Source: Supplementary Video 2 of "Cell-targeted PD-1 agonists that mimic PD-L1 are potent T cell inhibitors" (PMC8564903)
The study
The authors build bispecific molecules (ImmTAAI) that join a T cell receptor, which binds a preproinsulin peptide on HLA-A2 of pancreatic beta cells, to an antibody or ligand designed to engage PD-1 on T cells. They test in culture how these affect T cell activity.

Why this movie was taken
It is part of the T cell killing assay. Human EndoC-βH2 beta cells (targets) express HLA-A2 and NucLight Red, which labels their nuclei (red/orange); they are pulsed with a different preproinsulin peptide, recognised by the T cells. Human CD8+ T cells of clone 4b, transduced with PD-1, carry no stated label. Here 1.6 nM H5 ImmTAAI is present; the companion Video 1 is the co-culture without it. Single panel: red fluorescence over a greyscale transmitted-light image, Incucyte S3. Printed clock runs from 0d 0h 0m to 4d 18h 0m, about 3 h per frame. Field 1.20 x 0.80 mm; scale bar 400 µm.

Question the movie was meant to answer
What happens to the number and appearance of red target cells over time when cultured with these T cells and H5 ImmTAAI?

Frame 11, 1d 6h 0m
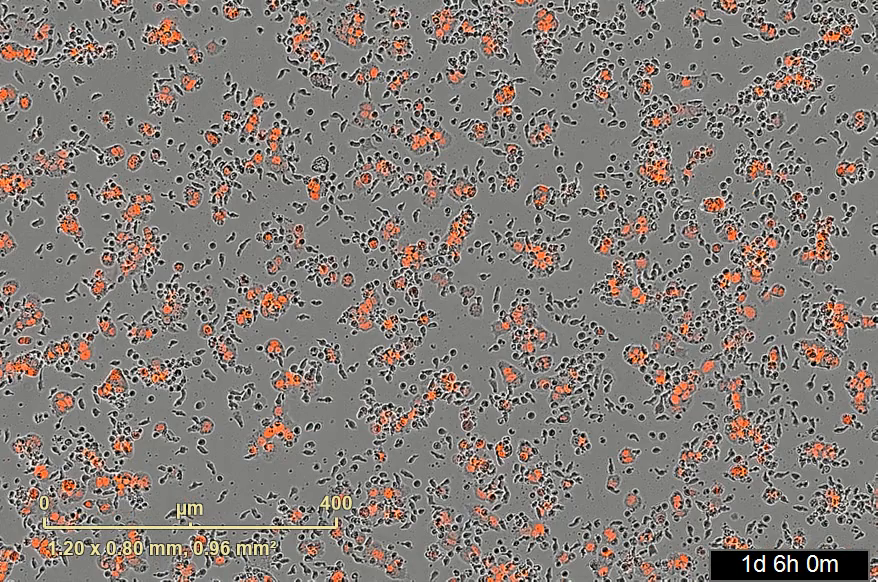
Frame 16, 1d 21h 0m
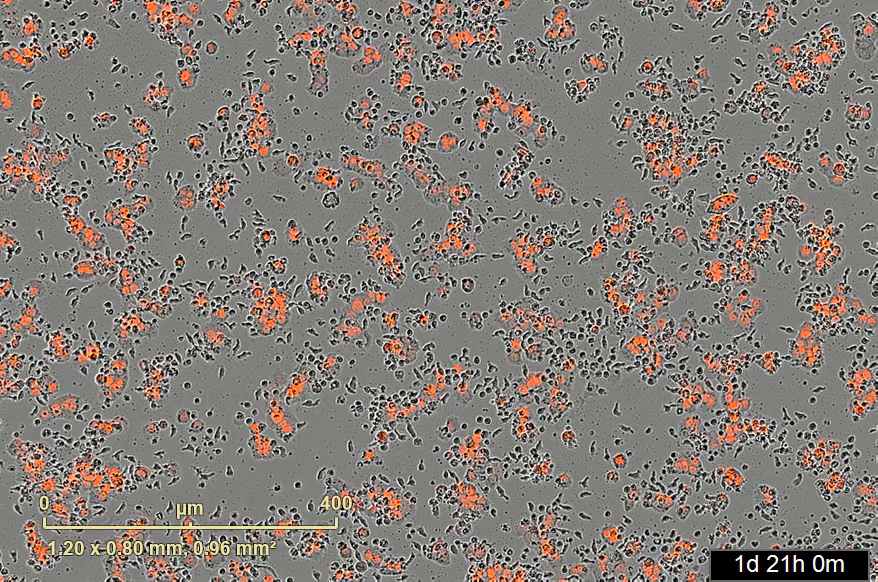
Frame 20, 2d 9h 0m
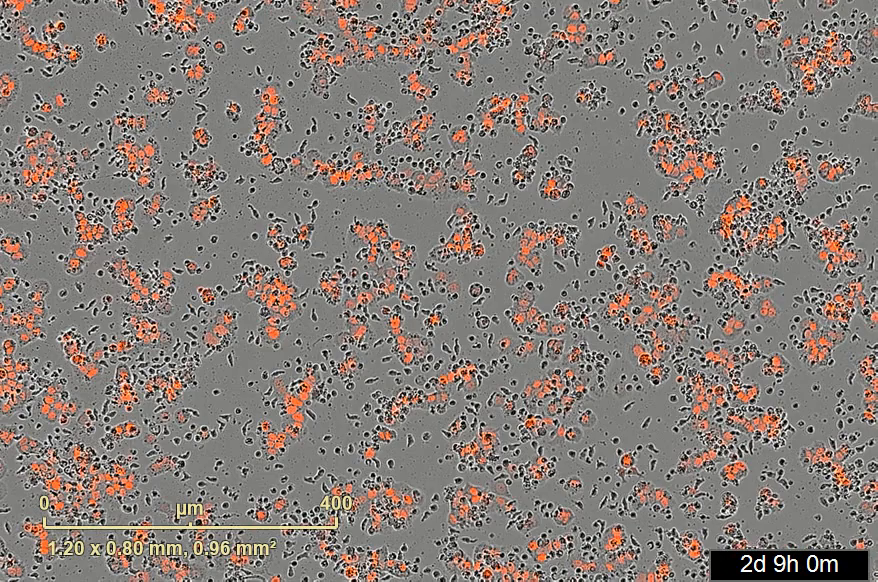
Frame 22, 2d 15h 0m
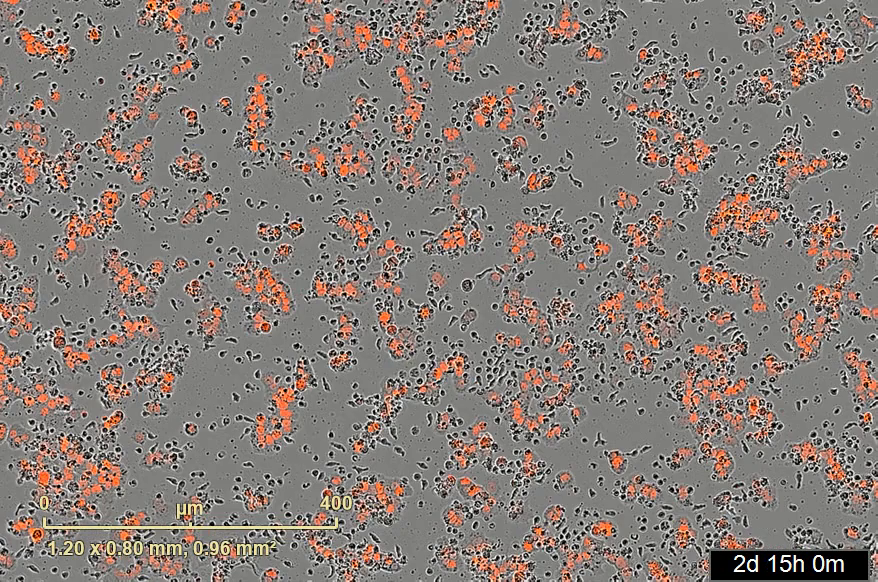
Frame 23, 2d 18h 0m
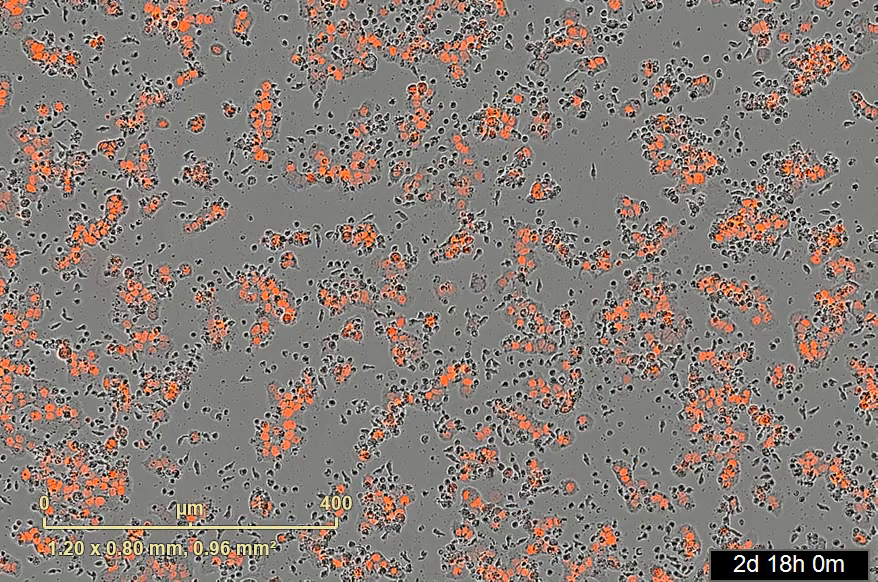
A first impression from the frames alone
Beta cell label triples from its low point, faster than the published growth rate allows. Seen: NucLight Red cover falls to about 4.8% of the field near 1d 0h, then climbs almost without pause to about 14.5% by 4d 18h, and distinguishable nuclei go from roughly 360 to 1,060 (values in the notes). Established: EndoC-βH2 cells are reported to double in about 5 days. Inference: division at that rate cannot give a threefold rise in under four days. Either the survivors divide faster than expected (released from crowding, or helped by T cell products), many early 'lost' targets were only hidden or dim, or reporter expression rises.

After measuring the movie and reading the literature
Surviving beta cells regrow near their normal rate
In one filmed field, about half of the labelled beta cell nuclei stop being countable in the first day with T cells, and the count then rises about 2.5- to 2.9-fold in under four days, close to the growth that the same paper plots for these beta cells grown alone.

What is missing comes first: births and deaths cannot be separated in frames 3 h apart, no movie shows beta cells alone, and only one field with H5 exists. The cause of the regrowth is therefore inferred.

The regrowth itself is seen. Countable nuclei fall from 725 to 367 at 24 h, then climb to 1047 at 114 h. The rise is 2.67-2.89-fold by five counting settings, or 2.47-fold if three frames are averaged at each end, because the lowest frame reads low. It occurs in 24 of 24 tiles, and an island can be seen to gain nuclei. The label does not brighten, nuclei hardly enlarge and faint objects are not plentiful at the low point.

The first reader is right that a five-day doubling cannot give this. That figure is real, but belongs to EndoC-βH2 Fucci cells in standard medium. The source paper plots its own red cells without T cells: about 1.9-fold in 63 h and 2.3-fold in 87 h, read by eye, a doubling of roughly 68-72 h. Fitted counts in the movie double in 68-74 h. Survivors growing at about their ordinary rate in this assay is enough.

Some measurements pull the other way. Correcting for merged nuclei gives a faster doubling, 53-56 h, though its reference set of isolated nuclei shrinks in size late and probably inflates the end. The first day of regrowth also looks fast, 40-56 h, but starts on the low frame and while crowded cells are spreading. Since the paper also counts objects, uncorrected counts are the fairer comparison. A modest speeding of division is not excluded, yet the paper's averaged 1.6 nM curve doubles in about 73 h, no faster than targets alone.

Without H5, the companion field falls to 132 nuclei and recovers 1.53-fold, with 15 of 24 tiles rising, as expected if killing continues.

The movie dips deeper than the plotted curve (0.51 against about 0.82) and is lower at 63 h (0.78 against about 1.19). A different repeat, a single field or undercounting could each be responsible; none was tested. The dip and regrowth are already plotted in Supplementary Fig. S6, and a later paper describes preserved beta cell growth in this assay. The finding is real, ordinary and in the source.

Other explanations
(1) Uncovering of hidden or clumped cells as the main cause: about 10%. For: area rises faster than counts early (doubling 36 h against 40-56 h over 24-45 h), and the merge-corrected trough is about 440-450, not 367. Against: counts pass the start by 1.44x and are still doubling at 65-76 h after 63 h, which uncovering alone cannot give. (2) Survivors divide faster than undisturbed cells through freed space or T cell products: about 10%. For: merge-corrected 53-56 h. Against: the paper's own H5 1.6 nM curve rises no faster than targets alone (about 0.82 to 1.19 over 24-63 h, about 73 h), and the no-H5 field rises less; residual killing could mask it. (3) Rising reporter expression: under 3%; brightness is flat or lower. (4) Drift or inflow: under 2%; small shifts, all tiles rise. The gap from 5 days is unexplained: that figure is for EndoC-βH2 Fucci cells in standard medium; a mitogen-rich medium increases their S/G2/M share, and T cells here are added in T cell cloning media. Medium as cause is untested.

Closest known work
Nearest: PMC8564903 (opened; source): same assay, dip, regrowth and targets-only curve plotted; only the 63-114 h stretch for clone 4b is not plotted. PMC13041756 (opened, passages; its figure not viewed): same clone and cells, PPI ImmTAAI 'preserved beta cell growth', normalised growth curves. PMC4178124 (opened, passages): EndoC-βH2 Fucci lines double in about 5 days in standard medium; mitogen-rich medium raises the cycling share; no T cells. PMC4670455 (opened, passages): PPI-specific CTL killing of EndoC-βH1; no regrowth in the passages read. PMC4731729 (opened, passages): EndoC-βH3, 11.5% of untreated cells EdU positive; no T cells. Nothing is left as new beyond the longer time course.

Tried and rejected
Brightness rise, dim pool, nuclear enlargement, local inflow, stage shift, duplicate frame and uneven clock do not explain the rise. The merge-corrected count went against an exact match and is reported, not discarded. Mitosis tracking was not attempted at 3 h spacing. Searches on serum and growth and T cell products and beta cell replication gave nothing closer in titles and openings.

